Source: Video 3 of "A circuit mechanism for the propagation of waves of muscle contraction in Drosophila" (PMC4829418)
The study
The authors look for nerve-cord interneurons involved in Drosophila larval crawling, map their connections by electron microscopy, and image or manipulate their activity. One class is the GDLs (GABAergic dorsolateral neurons), a pair in each abdominal segment.

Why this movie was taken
It belongs to the tests of GDL output in freely crawling third-instar larvae. GDL-GAL4 drives either tetanus toxin light chain (TNT, which blocks synaptic transmission) or Gad1-RNAi (against an enzyme that makes GABA). GDL-GAL4 also labels a few cells in the brain and subesophageal zone. The file opens with a title card; the larva appears pale on a dark background, and no fluorescent marker is described for this movie. The caption does not give the order of clips, whether controls are included, playback speed or scale. The methods describe wandering larvae on agar plates, filmed under a microscope at 30 frames/s for 30 s to measure waves; this movie probably comes from that assay.

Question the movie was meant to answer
Does blocking GDL transmission, or reducing GABA synthesis in GDLs, affect how larvae crawl, and if so how?

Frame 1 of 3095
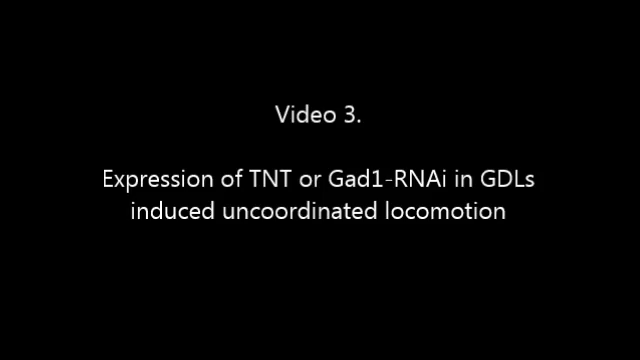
A crawling Drosophila larva moves by peristalsis: segmental motor neurons contract the body-wall muscles one segment after another, and in forward crawling the wave runs from tail to head. Each segment has to contract after its posterior neighbour and then relax, so timed inhibition in the nerve cord matters as much as excitation. GDLs, one pair per abdominal segment, are candidates for supplying it. In this study's wiring work, GDLs inhibit the excitatory premotor neuron A27h in their own segment, while A27h excites the GDL of the next segment forward, an arrangement that could hold that segment back until its turn.

The experiment disables GDL output in two ways. TNT cleaves synaptobrevin and so stops vesicle release, whereas Gad1-RNAi lowers the enzyme that makes GABA from glutamate. If both give similar defects, the loss of GABA itself is the likely cause, although the driver's few brain and subesophageal cells could contribute.

No larva is in view yet, so the system's state cannot be judged. The title card says locomotion became "uncoordinated", which is the authors' conclusion. The clips should be checked for waves that stall, slow, start out of order or overlap between segments, ideally against a control.

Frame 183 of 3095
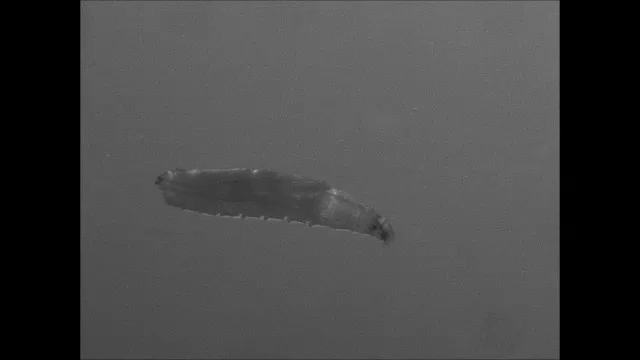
The first larva is a control with intact GDLs, so its crawling will set the baseline. Its label, iav-GAL80>UAS-TNT, names no GAL4 driver, so the toxin transgene should stay essentially silent and GDLs should release GABA normally. GAL80 blocks GAL4, and the iav promoter is known to be active in chordotonal organs, the stretch and vibration sensors of the body wall. Its use here suggests that the experimental animals carry it too, to spare these sensors, whose silencing could itself disturb crawling.

The larva lies extended, its tapered end with dark structures, probably the mouthparts, marking the head. Regular small projections along one edge are probably the ventral denticle belts, which grip the substrate, so it seems partly turned on its side. They mark the segmental repeat along which a wave could be followed. A single posture cannot show whether a wave is running, so coordination cannot yet be judged.

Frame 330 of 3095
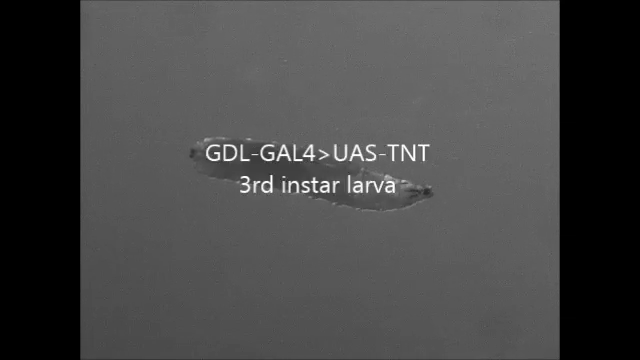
The larva is crawling headfirst, as expected when the nerve cord sends successive waves to the body-wall muscles. Relative to marks on the agar it gains about 0.6 of a body length in just under 150 frames, with the field shifted to follow it. The tail advances in five steps of roughly a tenth of a body length, about 25 frames apart, and the head keeps pace in small reaches. At 30 frames/s and real-time playback that is a stride about every 0.8 s, a baseline for intact GDLs. Between reaches the head draws in and curls under, as when mouth hooks engage and the anterior segments shorten. The belts stay in a regular row and no segment looks locked in contraction.

In the last moments the front end bends the opposite way, away from the row of belts. The larva lies partly on its side, so this is at least partly a lift toward the back, perhaps with a change of heading. The new label announces GDL>TNT, yet this larva closely matches the preceding one in position and appearance. The caption may have begun over the control's last moments, so this bend should not yet be counted as an effect of silencing GDLs.

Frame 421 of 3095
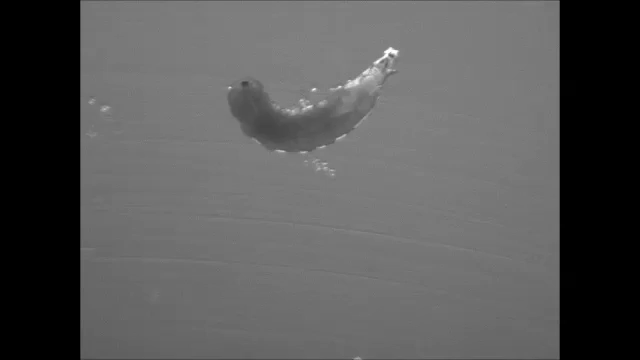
This larva should have silenced GDLs. With TNT blocking their vesicle release, A27h should lose the inhibition that GDLs normally give it, though nothing here measures that activity. The picture fades to black between this larva and the last, so the earlier bend belonged to the control, as suspected.

The new larva is curved into a C, with one end rounded and bunched and the other drawn out to a narrow tip. Longitudinal muscles have probably shortened along the concave side while those opposite are stretched, where the evenly spaced bright marks are probably denticle belts. The ends are hard to assign: the tapered one resembles the control's head, but the dark spot in the rounded one could be mouth hooks or spiracles.

Loss of GDL inhibition could let segments contract together or asymmetrically, but the control also bent, and a normal turn or a response to handling could give this pose. With one moment, neither wave timing nor persistence of the bend can be judged.

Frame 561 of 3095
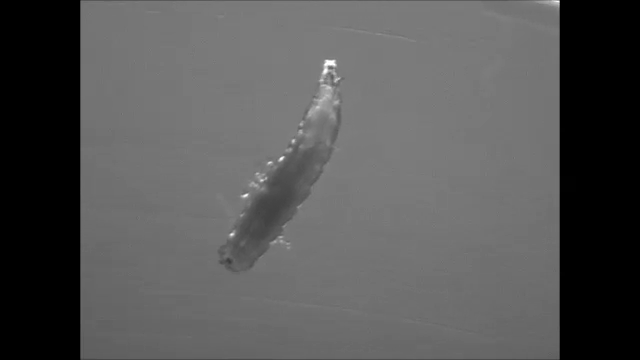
With GDL transmission blocked, the body-wall muscles still contract and relax on each side, but this larva spends the interval rearranging its posture rather than crawling. It first curls its anterior end tighter, then opens the C mainly by swinging the posterior half outward. That half briefly bends the other way, making an S, so contraction probably passed to the opposite side while the anterior bend persisted.

The straightened larva then lengthens its anterior end, but the tail barely advances relative to the agar marks and no complete tail-to-head wave is visible. The control travelled over half a body length in a similar number of frames. Weakened segmental timing could explain the difference, but so could normal reorientation or a pause, and playback speed is unknown.

The tapered end is now more likely the head, with an internal dark structure resembling mouthparts and side projections resembling anterior spiracles; the rounded end's dark spot is probably posterior spiracles.

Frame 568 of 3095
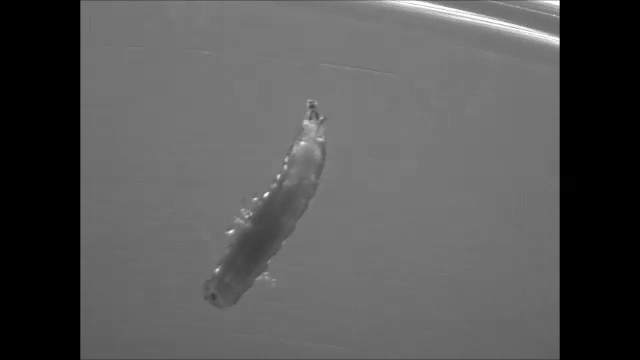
The GDL>TNT larva is essentially holding still over these few frames, with no contraction wave travelling along it. Its apparent displacement matches the shift of the scratches on the agar, so the field was moved and the animal did not crawl. The tail stays in place relative to the agar and the gentle bend persists. The head tip may have drawn back very slightly, too little to count as a step. The paired dark mouthparts now show clearly inside the narrow end, which strengthens its identification as the head.

The muscles are probably maintaining a steady posture between movements. At 30 frames/s, if playback is real time, the interval is only about a quarter of a second, shorter than a typical third-instar forward wave, which takes around a second. This stillness therefore neither supports nor weakens a role for lost GDL inhibition. A useful test is whether the next attempt starts at the tail and passes cleanly forward.

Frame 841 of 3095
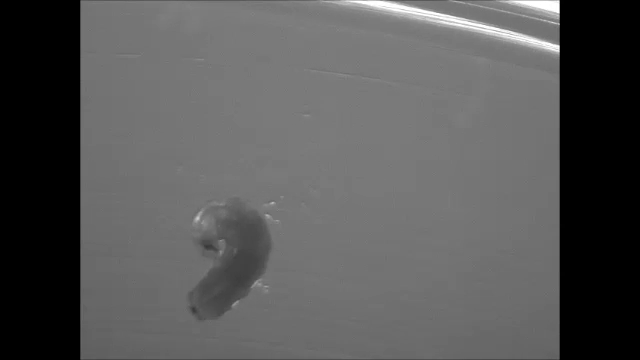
The larva with blocked GDL transmission bends its front end to the same side twice without taking a step. The anterior segments shorten and fold to one side, extend sideways, swing partly back toward straight ahead, then curl harder to the same side until the mouthparts lie against its own flank. The tail stays beside the same agar particles throughout, so no completed forward stride occurred, although brief local contractions could go unnoticed.

Anterior muscles can therefore still contract, relax and act on one side. Other work shows that the asymmetric activity behind larval turns is generated in the thoracic segments, separably from the peristaltic wave (PMC4446794). Losing GDL inhibition may favour bending, or keep waves from starting at the tail, but exploratory head casting could look similar; the repetition is only suggestive.

The bright bits beside the inner flank hold still on the agar as the body bends. They are debris rather than part of the larva, which makes them a landmark for the absence of a step.

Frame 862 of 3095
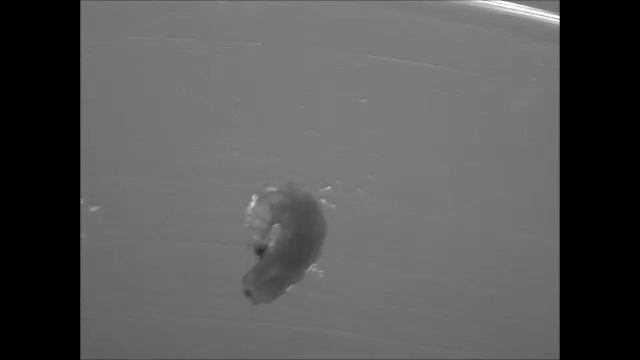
The GDL>TNT larva keeps its sharp bend but now lengthens the anterior segments within it, so the head reaches back along its own flank toward the tail. The mouthparts first swing from pointing into the flank to pointing tailward, then hold nearly still, perhaps drawing back slightly, before reaching a little farther. The tail and outer flank stay beside the same agar particles, so no peristaltic step accompanies this.

The longitudinal muscles on the inner side of the bend are probably still active, while segments nearer the head relax and are pushed out by internal pressure, perhaps helped by transverse muscles. Anterior motor circuits can therefore change head extension without releasing the bend or recruiting the tail. This fits local activity uncoupled from whole-body waves, as loss of GDL inhibition might cause, but a deep head cast or exploration of its own body could look the same. The interval is probably under a second, so absence of a wave here says little.

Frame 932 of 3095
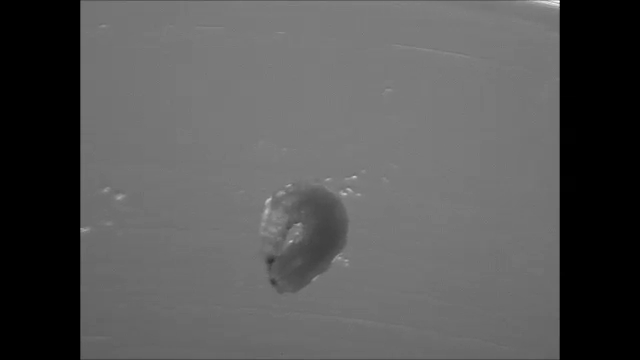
The GDL>TNT larva extends its anterior segments farther while holding the bend, bringing its mouthparts beside the spiracle-bearing tail and nearly closing the body into a ring. The head moves tailward in small advances with brief pauses. From about midway, a wider patch of agar shows inside the loop, so the anterior segments seem to bow away from the flank as they extend. The tail and outer flank hardly move relative to the agar particles.

The inner longitudinal muscles are probably keeping the bend while internal pressure lengthens the relaxed segments nearer the head. At 30 frames/s and real-time playback, this lasts over two seconds, longer than a typical forward wave, and no contraction is seen sweeping from the tail. That makes failure to start or sustain crawling somewhat more plausible than before. Still, intact larvae can bend deeply and pause, and the driver's brain and subesophageal cells could contribute. The tight C also resembles a nociceptive bend, but no rolling follows here.

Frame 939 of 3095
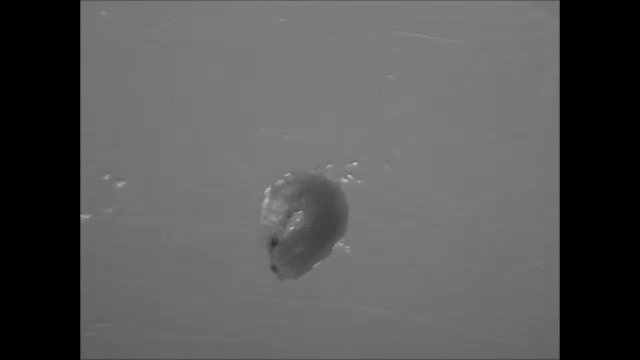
The GDL>TNT larva stops reaching toward its tail and draws its mouthparts back a little, while the rest of the body holds the bend. Relative to the spiracle-bearing tail, the mouthparts pull away and slightly inward toward the flank. Most of this happens at the very start of the interval, and they then stay near the new position. The tail, outer flank and agar particles shift together, so the field moved and the animal took no step.

Such a quick, small withdrawal probably comes from the muscles that retract the mouthparts or from brief shortening of the most anterior segments, perhaps after touching the tail, though contact cannot be confirmed. Either way, head muscles still act without releasing the bend or recruiting the posterior segments. At 30 frames/s this spans about a quarter of a second, so the missing wave adds little evidence about GDLs. Whether the bend now opens, and whether a wave then starts from the tail, would be more telling.

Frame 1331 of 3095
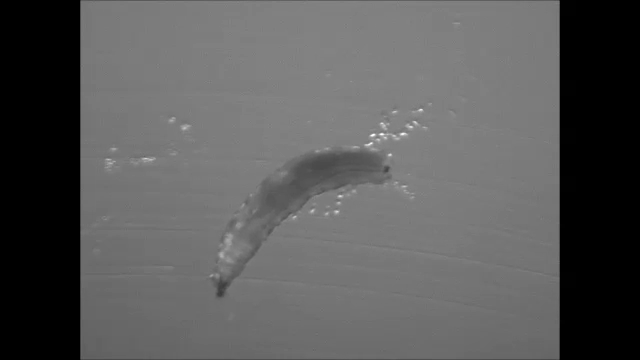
The larva with blocked GDL transmission releases its bend and crawls forward, so its motor system can still launch whole-body waves. The mouthparts first pull away from the tail and advance over the agar while the tail stays put. The tail then swings outward as the C opens, probably because longitudinal muscles inside the bend relax.

Three strides follow. Each begins with a quick step of the tail, the first combined with its outward swing and the next two carrying it roughly 0.07 and 0.1 of a body length past fixed particles. About 30 frames later the blunt, drawn-in front stretches out again. The order is therefore tail first and head last, as in normal peristalsis, and each stride finishes before the next begins. What differs is the rhythm: tail steps come about 55 frames apart, against about 25 in the control, with the tail motionless in between. At 30 frames/s that is a stride every 1.8 s or so, if playback is real time in both clips.

This weakens my earlier suggestion that silencing prevents crawling from starting. Infrequent waves with long pauses fit better, and a review of GDL work reports that silencing GDLs slows forward locomotion (PMC5907184).

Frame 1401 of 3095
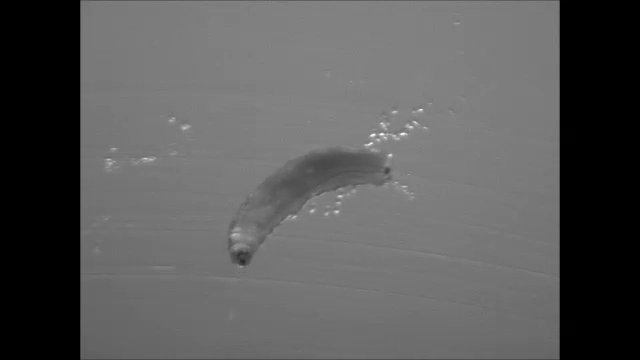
The larva with blocked GDL transmission stops advancing after its forward move and works only its front end again. The head draws back slightly, turns toward the inner side of the body's bend and holds there briefly. It then swings back and shortens in steps until the mouthparts are tucked into a blunt, folded tip, pulled back by roughly a sixth of a body length. The spiracle-bearing tail stays beside the same agar particles and the mid-body hardly moves.

The sideways turn is probably one-sided contraction of anterior longitudinal muscles, and the retraction a more bilateral one. Anterior shortening normally ends a forward wave, but here no contraction is seen arriving from the tail, nor does one pass backward as in reverse crawling. At 30 frames/s this lasts over two seconds, so poorly sustained crawling, with local contractions that do not spread, remains plausible with GDLs silenced. Ordinary head casting during a pause would look the same.

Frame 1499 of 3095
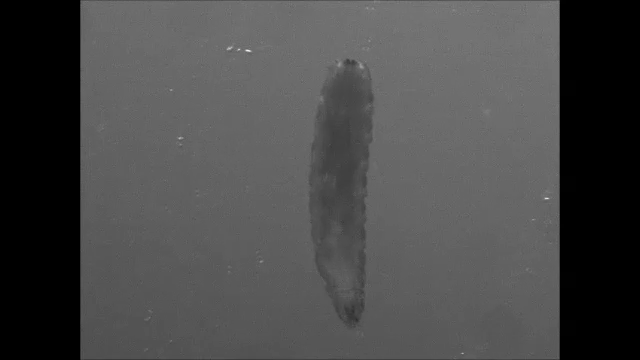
This larva should have working GDLs while keeping the toxin in the driver's brain and subesophageal cells, so it tests the off-target worry raised earlier. Its title card reads GDL-GAL4, tsh-GAL80>UAS-TNT and marks it as a control. The teashirt (tsh) promoter is known to be active in the trunk, so GAL80 should block GAL4 in the nerve cord but largely not in the head. Normal crawling here would point to nerve-cord cells, most likely GDLs, as the source of the TNT defect.

The larva lies nearly straight, with regular scalloping along its sides from segment to segment, so longitudinal muscle tone is probably balanced left and right. The tapered end, with dark structures inside, is probably the head, and the paired dark spots at the blunter end the posterior spiracles. One posture cannot show wave timing. The GDL>TNT clip ended with its larva's head drawn in, so whether that animal resumed crawling is unknown.

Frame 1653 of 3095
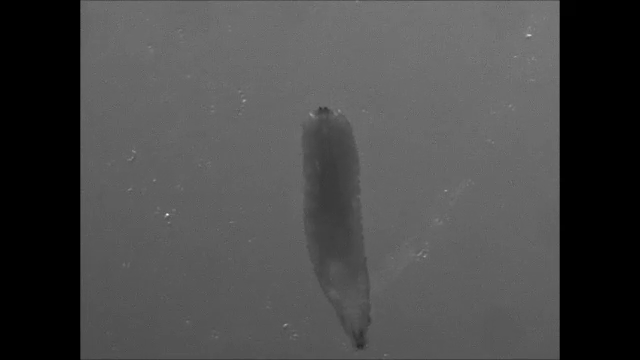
With GAL80 probably blocking TNT in its nerve cord, this larva crawls steadily headfirst, keeping its trunk nearly straight. Relative to agar particles its head gains roughly 70% of a body length, in well under half the frames the GDL>TNT larva took for a similar gain.

The same cycle repeats throughout. The tail advances while the head hardly moves, shortening the body by about a tenth, then the blunted head reaches out as the body lengthens again. Four such reaches come about 34 frames apart, just over a second at 30 frames/s, and the tail is already advancing again soon after each. In the later cycles the head also bends slightly sideways. This fits contractions travelling forward from the tail, with anterior segments relaxing and extending afterward, plus mild steering. The strides follow one another without the long tail pauses of the GDL>TNT larva, whose strides came about 55 frames apart.

If TNT remains active in the brain and subesophageal cells, silencing them alone does not stop crawling here. That strengthens the case for trunk neurons, most likely GDLs, but it is one animal per genotype and playback speeds may differ.

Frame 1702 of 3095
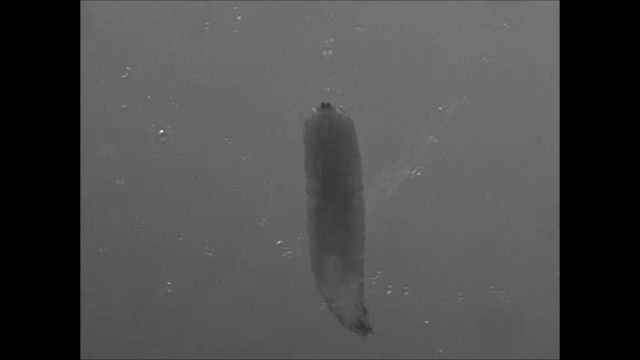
With TNT probably blocked in its nerve cord, this larva keeps crawling with regular rhythm, so its trunk circuits are launching one forward wave after another. The spiracle-bearing tail advances in every sampled step, while the head moves in two bursts separated by a near stop. In both cycles, a pale transverse crease appears just behind the blunted head before the tapered tip lengthens. The crease probably marks a contraction reaching the anterior segments, which then relax and extend. The second reach bends sideways without interrupting the tail's advance, so steering and propulsion occur together.

The creases recur about 25 frames apart, which would be a little under a second at 30 frames/s and real-time playback, near the usual stride period. The body gains about 30% of its length over the agar. Unlike the GDL>TNT larva's repeated head bends, this one accompanies whole-body progress. That strengthens a trunk source for the defect, though segment-by-segment timing remains unresolved.

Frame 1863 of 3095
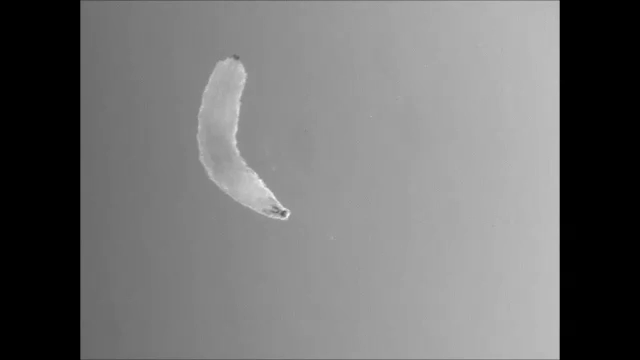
This larva should have GDLs that make and release GABA normally, because it serves as the control for the second way of disabling them. The new title card reads iav-GAL80>Gad1-RNAi (VALIUM20) and names no GAL4 driver. The hairpin RNA should therefore hardly be made, leaving Gad1 to keep converting glutamate to GABA. VALIUM20 is a vector that expresses short hairpins. This animal controls for the transgene itself and its genetic background.

The larva bends smoothly around mid-body, with dark mouthparts inside its narrow, extended front and probably the posterior spiracles at the blunter end. Longitudinal muscles on the inner side are probably more shortened than those opposite, as in an ordinary turn. A bend is thus not by itself a sign of lost GDL output; the GDL>TNT larva stood out more for its persistent, nearly closed bend and little progress. One posture of this new animal cannot show wave timing, so its crawling still has to provide the baseline for the knockdown.

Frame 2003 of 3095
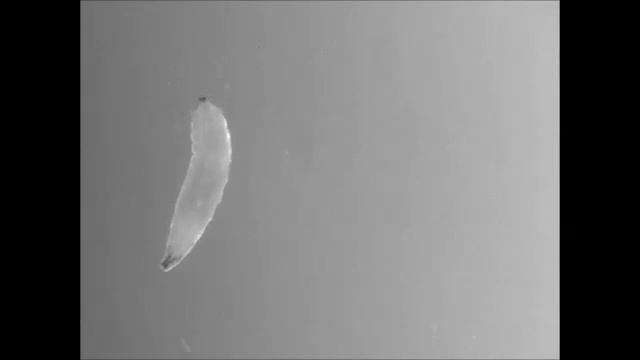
The control larva for the knockdown crawls headfirst, makes one sharp turn and goes straight back to crawling, as expected if its trunk circuits have normal GABA signalling. The initial bend opens as head and tail advance together over the agar, and the trunk straightens. The anterior half then swings to the opposite side within about 25 frames, folding the body near its middle while the tail almost stops. Longitudinal muscles on the new inner side have probably contracted while propulsion paused. The tail then advances again, and the bend shallows and shifts toward the tail as the trunk follows the new heading.

The tail covers roughly 70% of a body length, close to the tsh-GAL80 control over a similar number of frames. Before the turn it advances in steps about 25 frames apart, much like the first control. Deep bending is therefore normal; what set the GDL>TNT larva apart was how long it went without a stride. Its tail stayed in place for more than 500 frames around its bends, whereas this one paused for only about 40. The sampled moments do not resolve segment-to-segment wave order here.

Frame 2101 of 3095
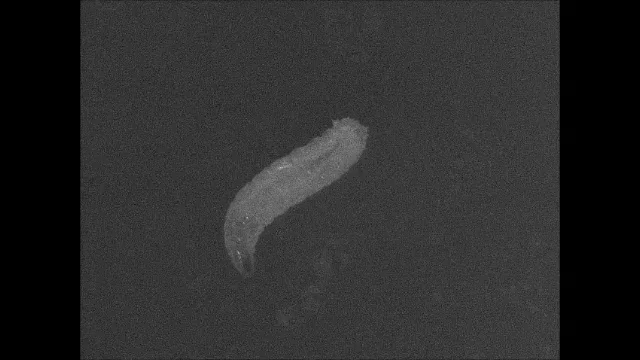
This larva should have GDLs that still fire and release vesicles, but with less GABA to send. Its title card reads GDL-GAL4>Gad1-RNAi (VALIUM20), so GAL4 drives a hairpin against the mRNA for the enzyme that makes GABA from glutamate. A27h should then receive weaker inhibition, although nothing here measures that. Unlike TNT, the knockdown spares any co-released transmitter, should affect the driver's brain and subesophageal cells only if they make GABA, and is probably incomplete. A milder defect than with TNT would therefore not be surprising.

The posterior trunk is nearly straight while roughly the front third bends to one side, probably through one-sided shortening of anterior longitudinal muscles. The narrow end, with a dark internal structure, is probably the head; small projections at the blunt end are probably around the posterior spiracles. Both control and TNT larvae bent their front ends, so this pose is not yet a defect. The test is whether the bend resolves into forward strides.

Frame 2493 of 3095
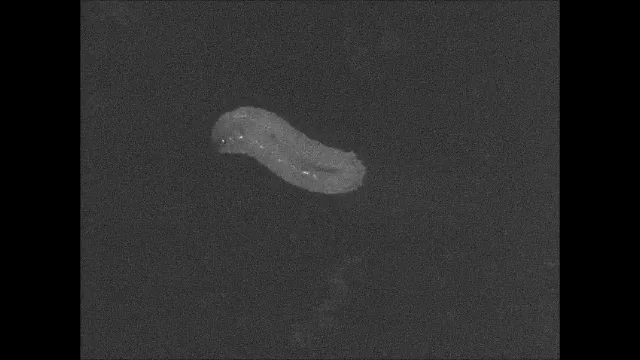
With Gad1 knocked down in GDLs, this larva bends and stretches its front half repeatedly while its tail gains little ground. The anterior segments first draw in, shortening the body by about a quarter, with folds across several segments on one side. The head then re-extends, swings toward the folded side into a deep bend and stretches out. Only then does the tail swing round, straightening the trunk, before the front folds toward its original side. Longitudinal muscles on opposite sides have probably contracted in turn.

Relative to the agar, the tail moves roughly a fifth of a body length, largely sideways, whereas the hairpin control's tail covered about 70% in far fewer frames. Waves could be missed between sampled moments, but sustained forward crawling would have carried the tail farther.

The resemblance to GDL>TNT makes lost GABA a likelier cause, perhaps through less restrained A27h. Ordinary head casting, or off-target RNAi effects, remains possible in this single larva.

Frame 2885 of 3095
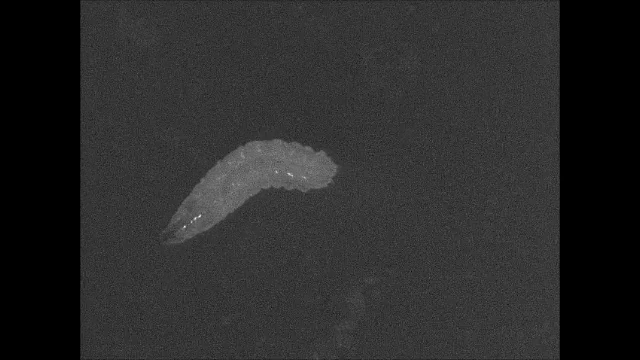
The Gad1-knockdown larva makes two small advances separated by a deep front-end bend, so its trunk circuits can propel it but do not sustain regular strides. The folded anterior segments first straighten and extend while the tail stays fixed relative to the agar. The tail then takes one step of about an eighth of a body length as the head reaches out. The head next draws in and curls to the same side as before, reaching roughly a right angle to the stationary trunk. Finally the bend shallows, the head stretches along the new heading, and the tail starts a second step. At that moment the posterior segments become closely scalloped while those ahead stay smooth, as expected for a contraction that begins at the tail.

A normal larva moves about 0.13 body lengths per forward wave (PMC3156121), so the completed step is about full size. The defect is in how rarely steps come: the two are about 235 frames apart, with the tail nearly still between them, whereas the controls stepped every 25 to 35 frames. In all, the tail covers about a quarter of a body length, against 70% for the hairpin control in roughly a third as many frames. As with GDL>TNT, this looks like poorly sustained crawling rather than paralysis, as expected if GABA from GDLs helps time successive segments. An ordinary reorientation could contribute.

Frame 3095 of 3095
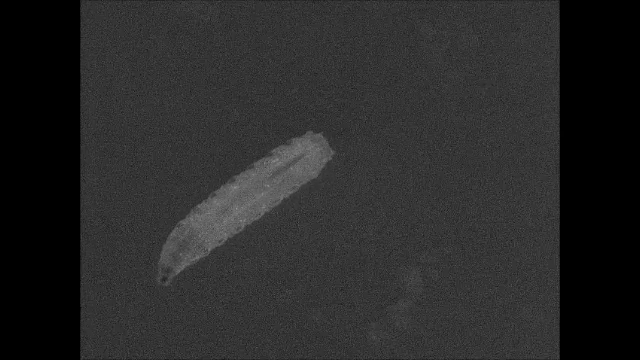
The Gad1-knockdown larva straightens and crawls forward, and its contraction waves now show clearly, so trunk circuits with less GDL GABA can still produce ordered strides. The head first reaches out after the preceding tail step, and the trunk falls in line behind it. Then come two more tail steps of roughly a tenth of a body length, about 65 frames apart. After each, a patch of closely scalloped, shortened segments passes from the tail through mid-body to the front in about 30 frames, and only then does the tapered head stretch out again. By the end the tail is still and only the head tip curves slightly.

Each wave runs in the normal direction, and no two waves overlap. The rhythm is slow: a stride about every 2 s at 30 frames/s and real-time playback, against about 1 s in the controls. The tail covers roughly 30% of a body length, against about 70% for the hairpin control in fewer frames.

Together, the clips support slow, interrupted crawling when GDL output or GABA is reduced, with waves that are infrequent rather than scrambled whenever they can be followed. Weaker restraint of A27h is a likely route, but how that lengthens the gap between waves is not shown. They show few animals, and small timing errors between neighbouring segments could still escape notice.

